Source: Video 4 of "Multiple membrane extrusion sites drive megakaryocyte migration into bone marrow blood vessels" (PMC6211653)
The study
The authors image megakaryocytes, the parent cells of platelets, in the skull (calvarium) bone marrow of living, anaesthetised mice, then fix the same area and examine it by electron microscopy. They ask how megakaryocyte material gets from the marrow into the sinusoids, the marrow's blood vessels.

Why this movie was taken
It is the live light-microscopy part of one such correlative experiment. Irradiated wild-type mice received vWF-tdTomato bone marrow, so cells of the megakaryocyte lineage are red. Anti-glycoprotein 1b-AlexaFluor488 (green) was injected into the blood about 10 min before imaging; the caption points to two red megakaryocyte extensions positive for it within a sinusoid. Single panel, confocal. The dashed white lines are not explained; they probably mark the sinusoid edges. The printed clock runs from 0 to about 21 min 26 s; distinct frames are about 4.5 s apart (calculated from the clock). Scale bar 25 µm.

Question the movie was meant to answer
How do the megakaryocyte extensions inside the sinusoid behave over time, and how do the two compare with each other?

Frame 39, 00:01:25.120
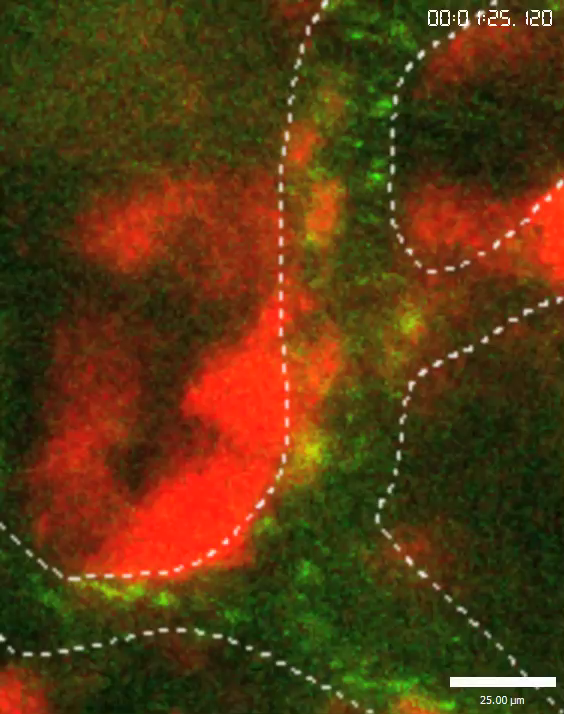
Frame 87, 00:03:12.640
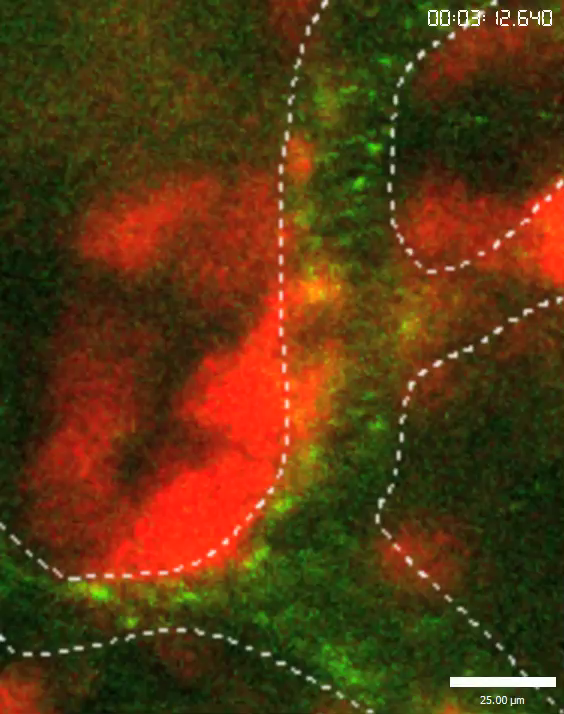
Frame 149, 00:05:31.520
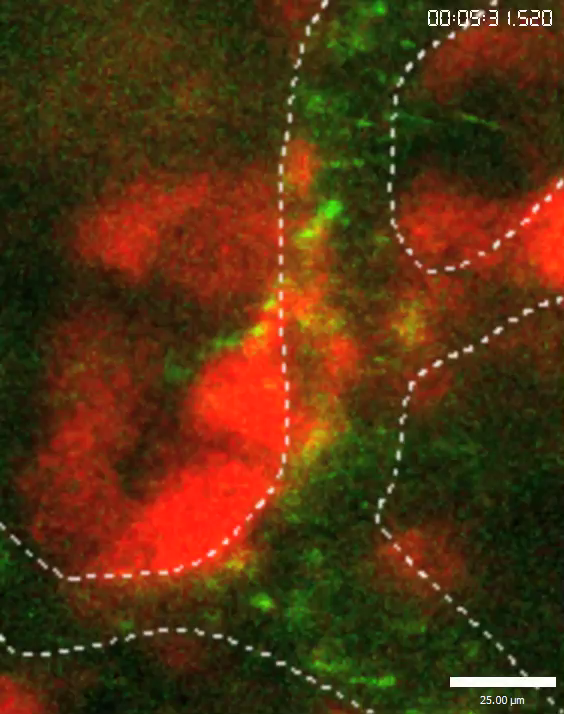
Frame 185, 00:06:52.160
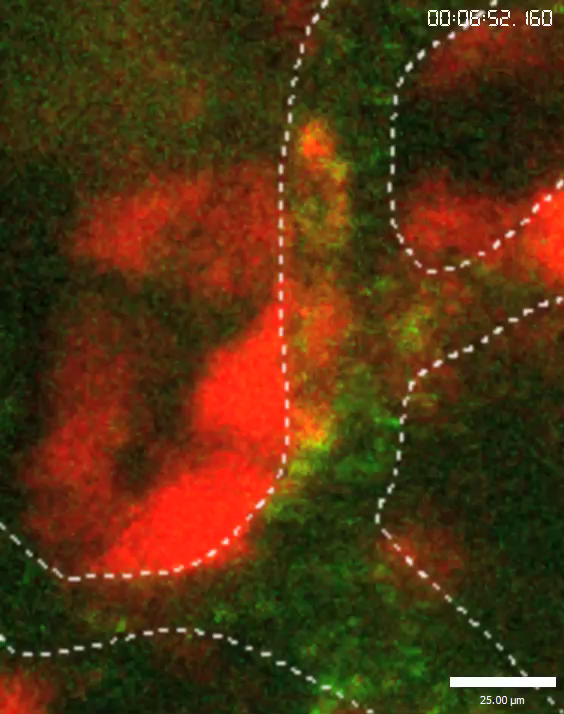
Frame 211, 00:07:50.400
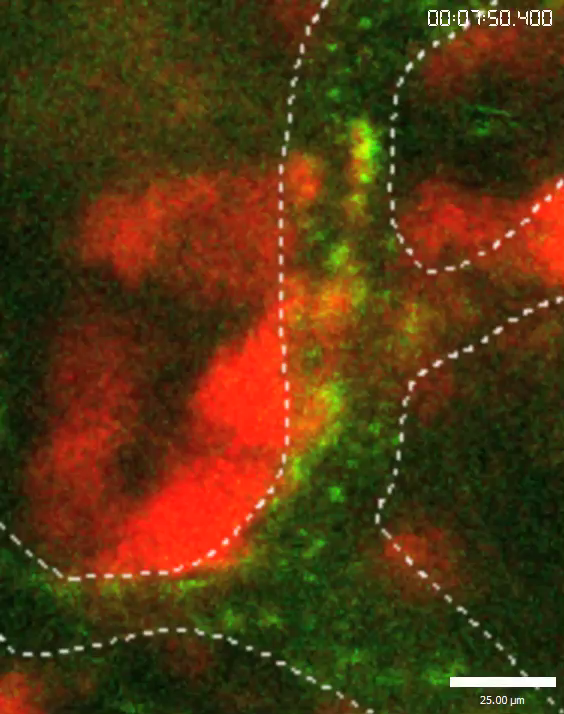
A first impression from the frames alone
The 'held' wall lobe makes a net journey of about 20 µm toward the bulge while the long process reaches the other way. Seen: behind the back-and-forth motion described in the notes there is a slow net shift. The lobe lies far along the wall at 01:25, is nearer the bulge at 08:33, jumps back by about 09:47, then advances again (14:02, 15:45) and settles close to the bulge's marrow-side apex from about 17:40. Compared by eye against the scale bar, the net shift is roughly 20 µm, several times the lobe's own width. In the last minutes the outer end of the long process lies on the lobe's far side, so the two structures occupy opposite sides of one spot in the same flow. Inference: a compact lobe on a short fixed neck should swing about one point and not relocate this far. Possible causes are retraction toward its neck, crawling or adhesive stick-slip along endothelium, a longer hidden stalk, or the lobe being a hairpin of the long process. The 'short lobe on a narrow neck' identity therefore needs testing.

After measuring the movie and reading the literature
Blood-vessel lobe returns toward its parent cell
In one movie, one small lobe of a platelet-making cell inside a marrow blood vessel moves about 20 µm against the flow and comes to rest near its parent cell's opening in the vessel wall, which fits the extending and shortening the paper already describes.

Two limits come first. This is one lobe in one movie, and I could not see a stalk joining it to its parent cell while it was far out. Flow speed and depth were not recorded in a form I could test.

In living mouse skull marrow, two red megakaryocyte extensions hang in one sinusoid. The first reader noticed that the compact lobe at the wall ends about 20 µm nearer the bright cell bulge, and doubted that a lobe on a short neck could do so.

The movement is real. Tracked through all 576 frames, the lobe shifts 19.5 µm upstream between the second minute and the last two, and about 30 µm from the start. Of 21 one-minute steps, 13 go upstream, 6 downstream and 2 are still. All four marrow patches move 1.2 µm or less, and the same measurement recovers an imposed shift. From 17 min the lobe is nearly still. The reader's 'jump' near 09:47 is a gradual move, and the long process has little net journey, being about as far out at the start as at the end.

The authors' electron microscopy mostly removes the puzzle. The lobe does not come from the bulge but from a third cell, M1, and ends as a short stub at M1's wall crossing. Hand-picked landmarks put that crossing within about 11 µm of the lobe's resting place. Movement toward the bulge is thus also movement back to its own exit. A short neck describes the end state only. The hairpin idea fits poorly, since the extensions have separate parents and part cleanly.

The authors state that both extensions protrude and retract, and mark this lobe at six times. They plot large shortening in 3 of 4 other, platelet-depleted cases. The net distance is new; the behaviour is not.

How it returns is untested. Active shortening and passive recoil are not separated. The missing stalk, and a lobe that does not swell on return, leave some room for a piece already cut and creeping along the wall. My earlier suggestion that the long process tows the lobe failed: during contact the lobe moves more upstream, not downstream. Whether return and stillness came before the cut seen in fixed tissue cannot be told from this single event.

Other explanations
Passive recoil of the stalk as flow drag falls: a version of the main reading, not separated from active shortening. For: lobe and long process both move upstream at about 0.5-1.4 min. Against: they later end on opposite sides; velocity correlation is within the shift null (rho 0.23, null -0.25 to 0.29), a weak test.
Crawling or stick-slip of an already severed lobe: about 15%, raised because no stalk is visible. For: hugs the wall; detached from M1 in EM. Against: the break is on the marrow side with the piece at M1's pore; motion is against flow.
Hairpin of the long process: about 5%. EM gives the two separate parents (M1, M2), and they part cleanly at frames 353-359. Live-to-EM identity is the authors'.
Identity swap or successive bodies in the plane: about 5%. Contacts near 6-7, 9-10 and 11.5-13.2 min leave room; the last 8 min are unambiguous.
Towing of the lobe downstream by the long process: tested and not supported. Lobe velocity during contact is more upstream, not less (2.9 against 0.1 µm/min; one-sided p for towing 0.97; p 0.73-0.97 across 8 settings).
Stage or tissue drift: excluded.
Remaining about 5%: something not listed.

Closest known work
Nearest, PMC6211653 (source, opened): same lobe, reported as protruding and retracting, marked in Fig 3A, severed in EM. Left as new: only the measured track (net 19.5 µm, final stillness).
PMC5481742 (passages opened): intravital skull imaging of proplatelets entering sinusoids; no retraction track in what I read.
PMC8063926 (passages opened): fixed-tissue EM; 'retraction' there means reticular cells; proplatelets adhere to the luminal endothelium.
PMC10572188 (passages opened): intravital fetal budding against proplatelets; no match for retraction.
PMC12507435 (passages opened): intravital whole-cell exit and matrix anchoring.
PMC11186502 (passages opened): nothing relevant.
Bornert 2021, Potts 2020 and Junt 2007 were seen only as citations in papers I opened, not read, so priority outside the source is not settled.

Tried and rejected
Marrow drift. Duplicated frames. Tracker that swapped objects (replaced). Visible stalk: not found. Lobe growth as stalk is drawn in: none. Lobe and long-process velocity coupling: within null, weak test. Towing of the lobe by the long process, which my first report offered as a second option: tested, direction opposite, withdrawn. Flow speed: not measured; 2.24 s frames are too slow for platelets.

